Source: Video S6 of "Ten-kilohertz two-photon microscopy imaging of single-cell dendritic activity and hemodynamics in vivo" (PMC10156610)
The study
The authors build a two-photon microscope that combines acousto-optic deflector (AOD) scanning for very fast small fields with resonance-galvo scanning for large views, and test it on neurons and blood vessels in the auditory cortex of living, head-fixed mice.

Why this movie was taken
It is part of the blood-flow tests. One blood vessel is filmed without any injected dye; the grey signal is weak autofluorescence, which the authors attribute to red blood cells, excited at 920 nm. Single panel, 250 × 40 pixels, shown upright (40 wide, 250 high), recorded in AOD mode at 10,000 frames per second (0.1 ms per frame) and slowed to 100 per second. Many file frames appear to be duplicates. Pixel size is probably 0.133 µm (about 33 × 5 µm), the value listed for this mode. No clock or scale bar is visible in the frames supplied. Whether this mouse was awake or anaesthetised, and the vessel's diameter, are not stated for this movie.

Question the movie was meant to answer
Can individual red blood cells be detected without labelling at this frame rate, and if so, how do they move?

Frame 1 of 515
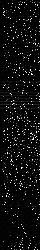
The system is a blood vessel in the living mouse auditory cortex, where red blood cells suspended in plasma deliver oxygen to the surrounding neurons and glia. Mouse red cells are flexible discs about 6 µm across. In other cortical work on awake mice, they squeeze through capillaries nearly in single file at median speeds of about 0.5–1.4 mm/s, and run much faster in larger, multi-file vessels [PMC9191662]. Heartbeat, upstream arteriole tone and local neural activity all adjust this flow.

With no dye in the plasma, the contrast depends on the cells' own weak fluorescence, which the authors assign to red blood cells, so cells should be brighter than the plasma gaps. The test is whether that signal reveals individual cells and their motion. At 1 mm/s a cell would move only about 0.1 µm per 0.1 ms frame, so each exposure nearly freezes it.

Here the red cells are probably present but not resolved. Signal is denser along the middle-to-lower stretch, thins over several micrometres near the lower end, then returns slightly at the very end. Uneven detection along the field could produce this, so it should not be read as cells separated by plasma. The individual specks are far smaller than a cell and probably reflect sparse photon detection. No cell outline or vessel wall is certain, and one frame cannot give flow direction or speed.

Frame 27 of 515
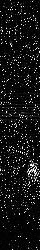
Compact fluorescent bodies, probably red blood cells, are now being carried through the vessel one after another. The first is already visible in frame 2, just beyond the dim lower end, and covers about 4 µm between frames 5 and 10, drifting inward as it spreads and dims. It is no longer clear by about frame 14, perhaps because it left the focal plane. A second enters at the same side, traceable from about frame 19, and has moved about 3.5 µm the same way between frames 23 and 27, so flow runs obliquely upward in this view.

No two successive frames are alike, so each file frame can be taken as one 0.1 ms exposure. Both bodies then travel at roughly 8–9 mm/s, far above typical capillary speeds and more like a larger arteriole or venule.

Each bright core is only about 2–3 µm across, smaller than a whole red cell. A tilted or deformed cell, or one only partly in focus, could explain this; a platelet or part of a white cell cannot be excluded.

The lower end stays dim throughout, so detection there is probably weak.

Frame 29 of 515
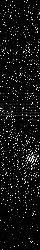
The second fluorescent body, still most likely a red blood cell, keeps riding the plasma in the same direction. Its centre advances about 1.5 µm over these two steps, now almost straight along the strip with little sideways drift. The speck pattern differs in all three frames, so none is a duplicate here. At 0.1 ms per step the speed is again near 8 mm/s, which supports the earlier estimate and a vessel larger than a capillary. The advance looks larger in the first step than in the second, but a centre defined by so few photons cannot show that the cell slowed.

The bright core looks smaller by frame 29, leaving a looser haze of signal around and behind it, but its peak signal falls only by about a fifth. Photon noise could produce most of that; the cell may also be shifting in depth or turning in shear. Physical shrinkage in 0.2 ms is implausible. No other body can be followed through these frames.

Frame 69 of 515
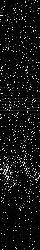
The flow keeps its direction and pace. The second body, probably a red blood cell, travels about 5.8 µm between frames 29 and 36, drifting across the stream as it goes. At 0.1 ms per frame that is again about 8 mm/s, so this longer track strengthens the estimate. It grows faint but can be followed to about frame 47, when it reaches the opposite side of the strip.

A dimmer, broader body follows from about frame 43 to 60, hard to see in any single frame but moving steadily at about 9 mm/s. By frame 69 a third, compact one, traceable from about 64, lies beyond the dim lower end on the opposite side of the strip. A looser patch about 4 µm across from it could be a neighbouring cell or another part of the same tilted one.

Different lateral positions favour a lumen wider than single file. Yet arterioles and venules usually carry densely packed red cells, so these sparse bodies are probably only the well-focused or brightest ones; rarer white cells or platelets remain possible.

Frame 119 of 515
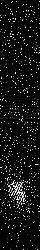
The vessel keeps delivering cells through the focal plane, and the newest gives the clearest signal so far. It was not recognisable in frame 111; traceable from about frame 116, by 119 it is a compact, obliquely tilted body about 4 × 2 µm in outline, just beyond the dim lower end. This approaches the size expected for a mouse red blood cell, probably an optical section through a tilted or flow-deformed disc. Its unusual brightness could reflect good focus, but a more autofluorescent white cell cannot be excluded.

Earlier, the compact body of frame 69 carried on to the side of the strip by about 75. Another body came in through the inflow side at about frame 82 and was followed to about 100. Between 86 and 94 it moved about 5.5 µm along the strip, roughly 7 mm/s at 0.1 ms per frame, close to previous tracks, and it then swung more strongly across the stream near the far end. Because it entered at the very side, it is unlikely to be the looser patch of frame 69, which already lay there or further inward and should have drifted away from that side.

Cells repeatedly appearing beyond the dim end suggest that the stream enters focus, or detection improves, there.

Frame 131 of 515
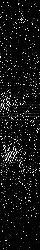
The stream now carries two cells in sequence, and the body from frame 119 clearly moves with it. This leading cell travels about 12 µm by frame 131 in nearly even steps of 2 µm per two frames. A second body emerges faintly at the dim lower end in frame 123, is bright by 125 and follows about 7–8 µm behind. Both move at roughly 10–11 mm/s at 0.1 ms per frame, slightly above earlier tracks. The cells may lie nearer the fast central stream, or the pulse may have raised flow.

The leading cell's section turns from oblique to more crosswise by frame 125, and it reaches the side by 131, looser but still distinct. Tumbling or deformation in shear probably explains the turn. The follower tilts the opposite way yet drifts toward the same side, so the streamline probably runs obliquely.

Two similar bodies close together favour red cells over a rare white cell, without proving it.

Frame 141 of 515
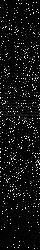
The two cells travel on as a pair and then slip out of detection, leaving the stream without a clearly traceable cell. From frame 131 to 136 each advances about 4–4.5 µm while staying roughly 7 µm apart, so neither is overtaking the other. At 0.1 ms per frame that is about 8–9 mm/s, closer to the earlier tracks than to the recent 10–11 mm/s; with such loose centres, I would not call it slowing.

The leader is still visible at 133 as a broader patch lying further inward. The follower stays compact through 134 while drifting toward the side, and both are faint by 136 and lost by 138.

They fade almost together but at different points along the vessel, so a single fixed exit from the focal plane does not explain it well. They probably follow different streamlines or tumble independently. The diffuse signal left through 141 does not prove a cell-free plasma gap.

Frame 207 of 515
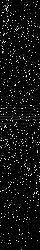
The vessel still carries separate fluorescent bodies, probably red blood cells, in the same direction. After a stretch with none clearly traceable (about frames 147–167), the clearest appears just beyond the dim end by about frame 170; in frame 174 it has a bright core about 2 µm across with looser signal trailing a few micrometres behind. It can be followed to about 186, some 11–12 µm onward from frame 174 and nearer one side, at roughly 10 mm/s, within the earlier range.

Fainter patches then appear along that side in frames 196 and 207. The first can tentatively be followed from about 189 to 198 at near 9 mm/s, so it would be beyond the view by 207. The later patch grows out of a broad one lying further inward at 204, so these are probably different cells rather than one slowed near a wall.

In frame 196 a compact cell lies at the extreme lower end, upstream of the dimmest stretch. The stream is therefore detectable before that stretch, so reduced detection there, rather than a single point of entry into focus, may explain the dimness better.

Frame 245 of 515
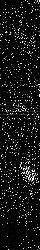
The vessel carries cells past in a loose sequence, still in the same direction. A fluorescent body about 2.5 µm across, probably a red blood cell, emerges by about frame 218 after a stretch with none I could follow. A broader patch in frame 226 lies about 6 µm beyond its position in 220 and nearer the side, which continues its track at roughly 10–11 mm/s at 0.1 ms per frame. It is lost by 232. A faint, diffuse body then passes further inward between about 230 and 242, near 8 mm/s.

By frame 245 another bright, oblique body about 4 × 2 µm lies beyond the dim stretch. It was not recognisable in 239, when at this pace it should have been some 5 µm upstream, which fits weak detection there. Two fainter patches lie ahead at roughly 9 µm intervals; the farther one probably is the diffuse body of frame 239, carried on about 4.5 µm.

If all three are cells, they form a procession. Their different brightness probably reflects depth and tilt, though photon clustering could mimic the fainter two.

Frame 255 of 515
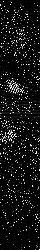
The vessel carries at least three cells, most likely red blood cells, in a train that keeps its spacing. The bright leader of the clear pair advances about 11.5 µm in ten file frames. A second cell becomes traceable behind it at the edge of the dim stretch by frame 247 and follows about 6 µm back, without gaining or falling behind. Both move at roughly 11–12 mm/s at 0.1 ms per frame, slightly above most earlier tracks. The nearer faint patch ahead in frame 245 moves onward in step, about 8.5 µm in front, and fades at the side around frames 252–253, which supports a dimmer cell rather than photon clustering.

A further body slips in through the inflow side near the far end at about frame 246. It gains only about 6 µm along the strip by 255, while increasingly swinging across the stream. The train's higher speed therefore reflects its streamline at least in part, and the paths bend toward the far end.

The train drifts toward the same side, supporting an oblique streamline. The pair ends with opposite tilts. Scan distortion would skew both alike, so they probably differ in orientation or deformation. The leader broadens and narrows but shows no clear full tumble.

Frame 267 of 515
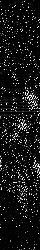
The vessel now seems to show flow at two speeds at once, as one probable red cell closes on another. The earlier train fades: its follower is lost by frame 259 and its leader by 261. Behind it, a cell near the side advances about 5.5 µm between frames 259 and 267, roughly 7 mm/s at 0.1 ms per frame. A second cell, lying further inward, covers about 8.5 µm, or 10–11 mm/s, so their separation along the stream falls from about 6 to 3.5 µm.

Pulsatile flow alone cannot explain simultaneous speeds this different. Part of the gap arises because the side cell is only now coming into the narrow strip, so its visible centre lags behind the cell itself; a smaller real difference between streamlines probably remains. The vessel wall itself is not visible. Streamline position may therefore explain some of the earlier speed differences I linked to the pulse.

By frame 267 another compact body appears at that side, with a diffuse patch further upstream; neither has a reliable track yet.

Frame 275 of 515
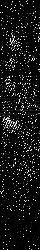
The vessel now carries at least three traceable bodies at once, most likely red blood cells, all on the same oblique course. The leader advances about 7.5 µm by frame 275, near 9–10 mm/s at 0.1 ms per frame, faster than its previous 7 mm/s. It has moved inward from the side, so it is no longer cropped and may also have reached faster plasma. The cell behind it spreads and becomes ambiguous after frame 270, with no sign of continued catching up, so the closing seen up to 267 did not last.

The body at the side in frame 267 proves to be a moving cell, covering about 5 µm by frame 272 before fading. The diffuse patch upstream sharpens into a bright body travelling near 11 mm/s, probably as it enters focus or weak detection ends. Its section turns from steeply oblique to more crosswise, as the frame 119 cell's did. Shear-driven rotation would explain both, but one optical section cannot separate rotation from deformation.

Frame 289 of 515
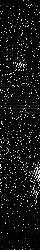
The vessel keeps carrying several bodies, probably red blood cells, along the same oblique course, at similar speeds. The bright body from frame 275 moves about 5.5 µm by 280, near 11 mm/s at 0.1 ms per frame, then fades at the side. One ahead brightens by 280 and can probably be followed from 277 to 284, about 6 µm at 9 mm/s, until the field edge cuts it off. A more inward cell, clear from 282, covers nearly 7 µm by 289, between 9 and 10 mm/s.

By 289 a bright body lies at the opposite side, cropped by the edge. It first appeared fainter in 287 and has moved about 2 µm. A dimmer patch trails it, either a second cell or part of the same one.

The strip is only about 5 µm wide, narrower than a red cell, so cells probably enter and leave through its sides. The visible edge therefore need not be the vessel wall.

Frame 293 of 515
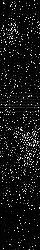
The vessel carries a new fluorescent body, most likely a red blood cell, into view from the side while the earlier inward cell moves on ahead. Both advance about 4.5 µm from frame 289 to 293, near 11 mm/s at 0.1 ms per frame, and stay about 14 µm apart. Matching speeds at different positions across the stream argue against strong local wall drag here.

The newcomer drifts inward and loses its cropped appearance, supporting entry through the side of the narrow strip along the oblique course. The dimmer patch keeps roughly 2.5 µm behind it. That spacing is less than a red cell's width, so the two may be parts of one tilted disc, although two overlapping cells remain possible.

By 293 the newcomer has become broader and looser, with signal spanning about 5 µm including the trailing part. The cell ahead also spreads and dims after 290. Changing tilt or depth probably explains both, since neither cell stalls.

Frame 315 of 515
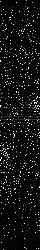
The vessel passes from a pair of clear cells to a short stretch with none I can follow, and then fresh bodies, probably red blood cells, arrive. The newcomer from frame 293 moves about 3.5–4 µm by frame 297, roughly 9–10 mm/s at 0.1 ms per frame, drifting inward as its signal spreads and thins. It cannot be followed reliably by 300. Its spreading before loss suggests that it tilts or leaves focus. The cell ahead is also gone by 297, when this pace would bring it near the end of the view.

Only diffuse signal remains at 304, which need not mean cell-free plasma. A looser patch beyond the dim stretch at 311 probably becomes the compact body at the usual downstream side by 315, 4–5 µm onward, again near 10–12 mm/s.

Another body lies at the inflow edge by 315, about 6–7 µm ahead. It comes in through that side at about frame 312 and moves at near 8 mm/s, so it is probably a separate cell on its own streamline rather than a faint patch carried along the strip.

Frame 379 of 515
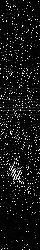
The vessel keeps moving separate bodies, most likely red blood cells, through the focal plane. One at the inflow side by frame 326 is new: it enters there at about 320–321, behind the edge body of frame 315, and moves near 9–10 mm/s while swinging across the stream. A faint, spreading body follows from about 330 and becomes too diffuse to trust by 340; none can be followed through 343–349. A bright body traceable from about 350 crosses the stretch beyond the dim end at near 13 mm/s and remains as the oblique body of 358. A faint patch ahead of it is the bright cell of 368, about 8 µm onward and further inward, at roughly 8–9 mm/s. The two pass at the same time, so the slower one again lies nearer the inflow side.

By 379 a bright body about 3 × 2 µm lies beyond the dim stretch, tilted opposite to the cell of 358. They are probably different discs in different orientations; the fine stripes are not resolved cell structure.

At 0.1 ms per frame, this interval lasts 6.4 ms, against roughly 100 ms for a typical awake mouse heartbeat. The pulse is therefore a poor explanation for brief or simultaneous speed differences.

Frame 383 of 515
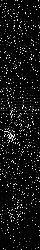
The flow carries one probable red blood cell steadily onward. The bright body from frame 379 advances about 5 µm by frame 383, roughly 1–1.5 µm in every step, so none of these frames is a duplicate. At 0.1 ms per frame that is about 12 mm/s, the upper end of the earlier tracks. The small unevenness between steps is within the error of locating so loose a centre.

The cell keeps its oblique tilt while drifting about 0.7 µm toward the nearer edge. Its section loosens in 381, lengthens to nearly 3 µm in 382, then becomes more compact by 383. It therefore does not tumble fully in 0.4 ms. Small rotation, a change in depth or photon noise could each alter the section.

A faint, broad patch appears in the dim stretch in 382 and persists in 383, about 9–10 µm behind. It is probably the next cell, seen through weak detection, but its own motion is still uncertain.

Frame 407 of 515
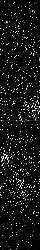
The vessel finishes carrying one short train of probable red blood cells, then delivers a new group. The dim patch trailing the bright cell in frame 383 proves to be moving: both advance 4–5 µm by 387, about 10–12 mm/s at 0.1 ms per frame, so it is probably the next cell. A fainter cluster ahead can tentatively be followed to 395 at near 10 mm/s. The bright cell probably becomes the looser patch just behind that cluster in 391; matching it to the cluster itself would require roughly 16 mm/s. By 399 little remains beyond a faint body near the inflow side, tentatively followed from about 390 to 400 at near 7 mm/s and probably cropped by the edge.

By 403 a bright body about 3.5 × 2.5 µm lies beyond the dim stretch. It reaches the usual downstream side by 407, near 12 mm/s, with a loose patch behind that may be another cell or part of it. Another body at the opposite edge advances only about 3 µm, but because the strip crops it, that need not mean slower flow.

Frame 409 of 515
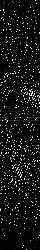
The vessel carries this small group of probable red blood cells onward together, without visible slowing or collision. The body at the inflow edge advances about 1.6 µm over two steps, and the loose central patch about 1.5–2 µm. At 0.1 ms per frame that is roughly 8–9 mm/s for both, within the earlier range. The edge body also shifts slightly inward and shows more of itself, so cropping, rather than slower plasma, probably explains part of its short advance by frame 407.

The bright body at the downstream side moves on in frame 408, weakens, and is no longer distinct by 409. It probably leaves through the side of the strip or shifts out of focus. The central patch stays about 4 µm behind it while both can be followed, then outlasts it as a smaller, loose core. That leans toward a separate cell, but the spacing is less than a red cell's width, so one tilted disc remains possible.

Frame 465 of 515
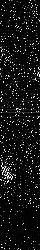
The vessel clears the earlier group of probable red blood cells and, after a stretch with few traceable ones, brings in a new bright cell. By frame 418 the body from the inflow edge has moved about 8 µm onward and 2 µm inward, and the loose patch behind it about 10 µm toward the downstream side. At 0.1 ms per frame these are roughly 9 and 11 mm/s, along the same oblique course. The first body now shows a complete core about 2.5 µm across, confirming that the field edge had cropped it. The patch's continued travel alone favours a separate cell.

The diffuse cluster of 428 is a faint moving body, followed from about 425 to 437 at near 12 mm/s toward the downstream side. The oblique body of 437 is a different cell: it slips in at the inflow side near the far end at about 434 and sweeps almost straight across the strip. Flow there therefore has a strong crosswise component, as if a side stream joins or the vessel bends. Nothing is clearly traceable in 446–456, probably because cells lie out of focus or outside the strip.

By 465 an oblique body about 3 µm long, traceable from about 461, lies at the downstream side just beyond the dim stretch.

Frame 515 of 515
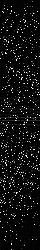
The vessel carries its last cells past. The bright body of frame 465 leaves through the side by about 470. A faint patch I overlooked at the inflow edge in 465 becomes the compact core of 473, 6–7 µm onward and further inward, at about 8 mm/s, and turns strongly across the stream as it leaves at the far end by 478.

Nothing is clearly traceable in 482–490. The body far along the view in 498 entered at the inflow side at about 491 and leaves by 503 on the same curved path, near 7–8 mm/s along the strip; that of 507 is a second cell, entering there at about 504. A faint last body shows beyond the dim stretch at the downstream side in about 510–514, and by 515 only scattered signal remains.

Individual bodies, most likely red blood cells, are thus detectable without dye, usually moving at about 8–12 mm/s at 0.1 ms per frame. That excludes a typical capillary but cannot by itself separate an arteriole from a venule. The whole record lasts about 51 ms, under one typical heartbeat, so it cannot give a cycle-averaged speed.

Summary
Red blood cells carry oxygen through this cortical vessel, suspended in plasma and driven by arterial pressure. With no dye in the plasma, compact autofluorescent bodies, most likely these cells, reveal the flow. Times assume 0.1 ms per file frame.

At 0 ms no cell can be resolved. From about 0.1 ms bodies advance along one oblique course, and none traceable reverses or stalls. Two travel as a pair at 11.8–13.5 ms, about 7–8 µm apart. A train of at least three passes at 24.4–25.4 ms, and several share the view around 26.6–29.2 ms. A bright cell moves steadily at 37.8–38.2 ms, followed by another group at 40.2–41.7 ms. Some intervals hold none I can follow, as at 44.5–45.5 ms. A faint last body shows at about 51 ms, and the final frame holds only scattered signal.

Most tracks run at 8–12 mm/s along the strip, with a few near 13. That excludes a typical capillary, but the vessel type is unconfirmed. Cells nearer the inflow side are slower on average, and paths bend across the stream toward the far end. Cells fade by leaving focus or the narrow strip; the vessel wall is never identified.

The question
Yes for detection and motion, less so for identity. About 40 bodies can be followed without dye, best in 116–136, 243–260, 267–281, 378–391 and 402–421. No two successive frames are alike, so duplication does not distort the speeds. Bodies keep their direction, usually at about 8–12 mm/s, sometimes in trains that keep their spacing.

Their identity as red cells rests on the authors' attribution, supported by frequent arrival, which is far too frequent for white cells. Averaged along six bright tracks, however, the cores are only about 2 × 1.5 µm at half brightness, small for a red cell unless it is cut edge-on, so platelets are not excluded for every body. Absolute speed depends on the assumed frame time and pixel size. Faint or lost cells make any count a minimum, so flux cannot be given.

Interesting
1. Speed depends on position and perhaps on time. Cells toward the inflow side are slower than simultaneous ones further across, as around 25 and 35–42 ms; cropping by the narrow strip exaggerates this, but a wider companion recording also slows toward that side. I am fairly confident of a velocity profile, which other work maps across cortical vessels [PMC9191662]. Allowing for position, speed also rises by about 3 mm/s to a maximum near 32–45 ms, then falls. The heartbeat could do this, but depth differences could too; confidence is low. Record many beats with ECG.

2. The vessel may be a venous confluence. Cells near the far end enter from the side and turn sharply across the stream. A wider label-free companion movie, if it shows the same site, has a trunk about 17 µm wide that a side stream joins. Converging flow would favour a venule, though a bend is possible; confidence is low to moderate. Trace the vessel to its source with plasma dye.

3. Sections rotate: the leader of 116–127 turns by roughly 70°, and the pair of 255 ends with opposite tilts. Shear may rotate or deform discs; confidence is moderate at best, because depth, few photons and edge cropping could mimic it. Few bodies are bright at once, although blood is normally crowded with red cells, so only well-focused cells or a brighter subset may be seen. Label red cells, white cells and platelets separately and compare several depths with rigid beads.

